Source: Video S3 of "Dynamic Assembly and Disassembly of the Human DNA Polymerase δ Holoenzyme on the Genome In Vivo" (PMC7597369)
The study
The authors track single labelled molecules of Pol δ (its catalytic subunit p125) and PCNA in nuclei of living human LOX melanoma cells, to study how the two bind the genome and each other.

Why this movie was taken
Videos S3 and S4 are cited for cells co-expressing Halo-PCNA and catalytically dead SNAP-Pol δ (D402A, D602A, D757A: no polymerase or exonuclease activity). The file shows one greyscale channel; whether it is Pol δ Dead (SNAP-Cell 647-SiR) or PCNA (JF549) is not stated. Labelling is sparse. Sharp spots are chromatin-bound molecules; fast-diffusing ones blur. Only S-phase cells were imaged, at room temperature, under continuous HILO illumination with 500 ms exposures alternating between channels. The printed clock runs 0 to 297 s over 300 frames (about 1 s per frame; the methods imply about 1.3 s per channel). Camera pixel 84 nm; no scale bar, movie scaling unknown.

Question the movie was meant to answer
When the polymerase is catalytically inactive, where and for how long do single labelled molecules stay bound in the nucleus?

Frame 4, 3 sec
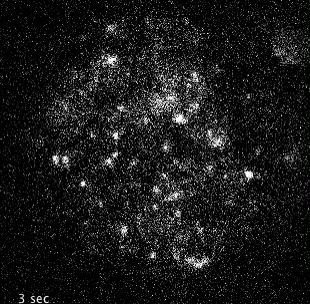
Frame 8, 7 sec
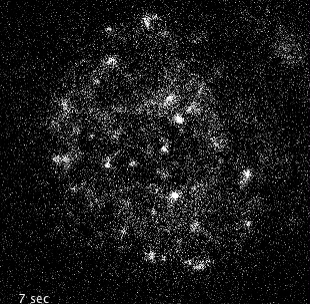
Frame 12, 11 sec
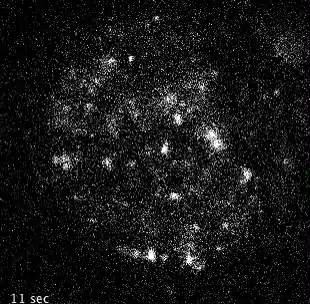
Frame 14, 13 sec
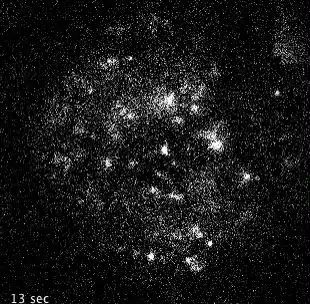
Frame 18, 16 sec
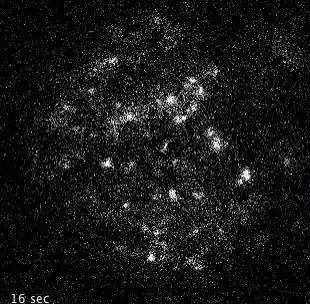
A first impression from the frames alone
The sparse central area has one recurrent docking point, not scattered visits. Notes treat molecules in the sparse area as separate arrivals. Across the sheets, compact signal returns to nearly the same point: through the first half minute, then around 50, 93-109, 126-129, 178-186, 255-263 and 297 s, while the surrounding area stays mostly empty. If the area is a nucleolus, as weak exclusion in the companion recording suggests, a single recurrent point could be replicating rDNA, a chromatin strand or envelope fold crossing it, or a replication site above or below it. Recurrence at one point fits a fixed substrate with several clamps better than random visits. The match in place is by eye and drift was not removed here.

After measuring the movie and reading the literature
A recurrent binding patch in a dark nuclear gap
In one replicating human nucleus, labelled replication proteins in both colour channels keep reappearing at one sub-micrometre patch inside a dark, possibly nucleolar gap; it looks like an ordinary replication hub, and blinking of a few long-bound molecules could account for part of it.

Replication proteins bind at discrete chromatin domains, so the question is whether visits inside a dark gap in this nucleus share a substrate. What cannot be tested comes first: there is no nucleolar marker, rDNA label or z-section, so the nature of the gap and of the DNA is unknown. A blink control also went partly against the claim. With gaps of up to 20 frames merged, the excess at the densest S3 point is marginal (p=0.04); with 40 frames it is gone (p=0.16), although close pairs remain slightly raised (p=0.04). Repeated arrival of separate molecules is therefore not proven.

The recurrence itself is seen. S3 and S4 drift together and register within half a pixel, so they are two channels of one nucleus. After correction, signal returns to a patch near x=165, y=142, mainly at frames 1-36, 45-71, 79-132 and 178-185, with weaker later bouts. With a short gap tolerance, 11 of 94 interior events lie within 3 px (p=0.0005), and 41% of detections fall in 5.5% of the area. The patch has sub-sites: two S3 spots occur together in 30 of 299 frames. Other, weaker grouping exists in the gap, especially in S4, so 'one point, not scattered visits' is too strong.

The best evidence for a real chromatin site is that both dyes use it. The top S3 and S4 hubs in the gap are 3.2 px apart, and S3 events lie near S4 events more often than locally shifted copies do (0.70 vs 0.47, p=0.014). Separate bright periods argue against bleed-through. Without this site the match is only suggestive (p=0.09), and same-frame overlap is not above chance, so holoenzymes are not shown here. A raised local background, which first suggested an island of chromatin, vanished in a quiet window.

The patch is ordinary in strength: 5th of 57 S3 hubs, 26th of 123 S4 hubs. The source paper already plots hubs of repeated Pol δ binding, stronger for the dead enzyme. Perinucleolar PCNA foci in mid S are established, and chromatin strands enter nucleoli. In the second cell, S1 showed no such patch and S2 a weak edge cluster, so the clear case is 1 of 2 cells. The likeliest reading is a known kind of hub beside, above or within a nucleolus. Replicating rDNA remains an untested possibility.

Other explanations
1. One or a few long-bound molecules blinking or moving in and out of focus at a few fixed places: about 25% as the main source of the S3 recurrences. For: merging gaps removes most of the statistical excess. Against: use by both dyes, and two spots at once in 30 frames, though those show two neighbouring sub-sites, not two molecules at one.
2. Random visits in both channels: disfavoured (p=0.0005 with short gaps), but p=0.16 on the maximum when 40-frame gaps are merged. About 5%.
3. Drift or camera defect: excluded; the patch follows the drift and is intermittent.
4. Bleed-through: not supported.
5. Within the hub explanation: chromatin above or below the nucleolus, rim chromatin or a strand or fold crossing it, or rDNA. Not separable here. A cytoplasmic cleft is less likely, because the gap is brighter than outside in both channels (S3 11.6-13.3 vs 7.2; S4 1.5-1.9 vs 0.4), though out-of-focus light may add to this.

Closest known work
Nearest: PMC7597369 (opened, the source): repeated Pol δ binding hubs in the same kind of data. Left as new: only the position of one hub in a nucleolus-like gap, and a hub-like pattern in both channels there.
PMC3447815 (opened, passages): live PCNA foci at nucleoli in mid S, stationary over time; focus level, not single-molecule.
PMC4829660 (opened, passage): perinucleolar PCNA rings mark mid S.
PMC6096769 (opened, passages): review; intranucleolar chromatin strands, and rDNA replicating in two phases; no live replisomes.
PMC9385865 (opened, passages): chromatin tunnels through nucleoli after CX-5461; drug-induced, not replication.
PMC4725372 (opened, passages): sptPALM shows slow PCNA in replication foci; no nucleolar passage returned.

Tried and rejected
S4 detection at a noise multiple: flooded with false spots because the black level is clipped; replaced by thresholds matched on detections outside the nucleus. Uneroded gap mask: included rim spots; eroded 5 px. Background island at the site: seen in a check, rejected by the quiet-window test in a check (frames 215-237 gave a raised value, 24.0 vs 13.8, but S3 events near there make it unreliable). Same-frame overlap as proof of complexes: rejected. Channel identity: S3 fades over 119 frames and S4 over 77, ~159 and ~103 s at 1.34 s, near the paper's 166.8 s (JF549, PCNA) and 99.3 s (SiR, Pol δ); suggestive only.

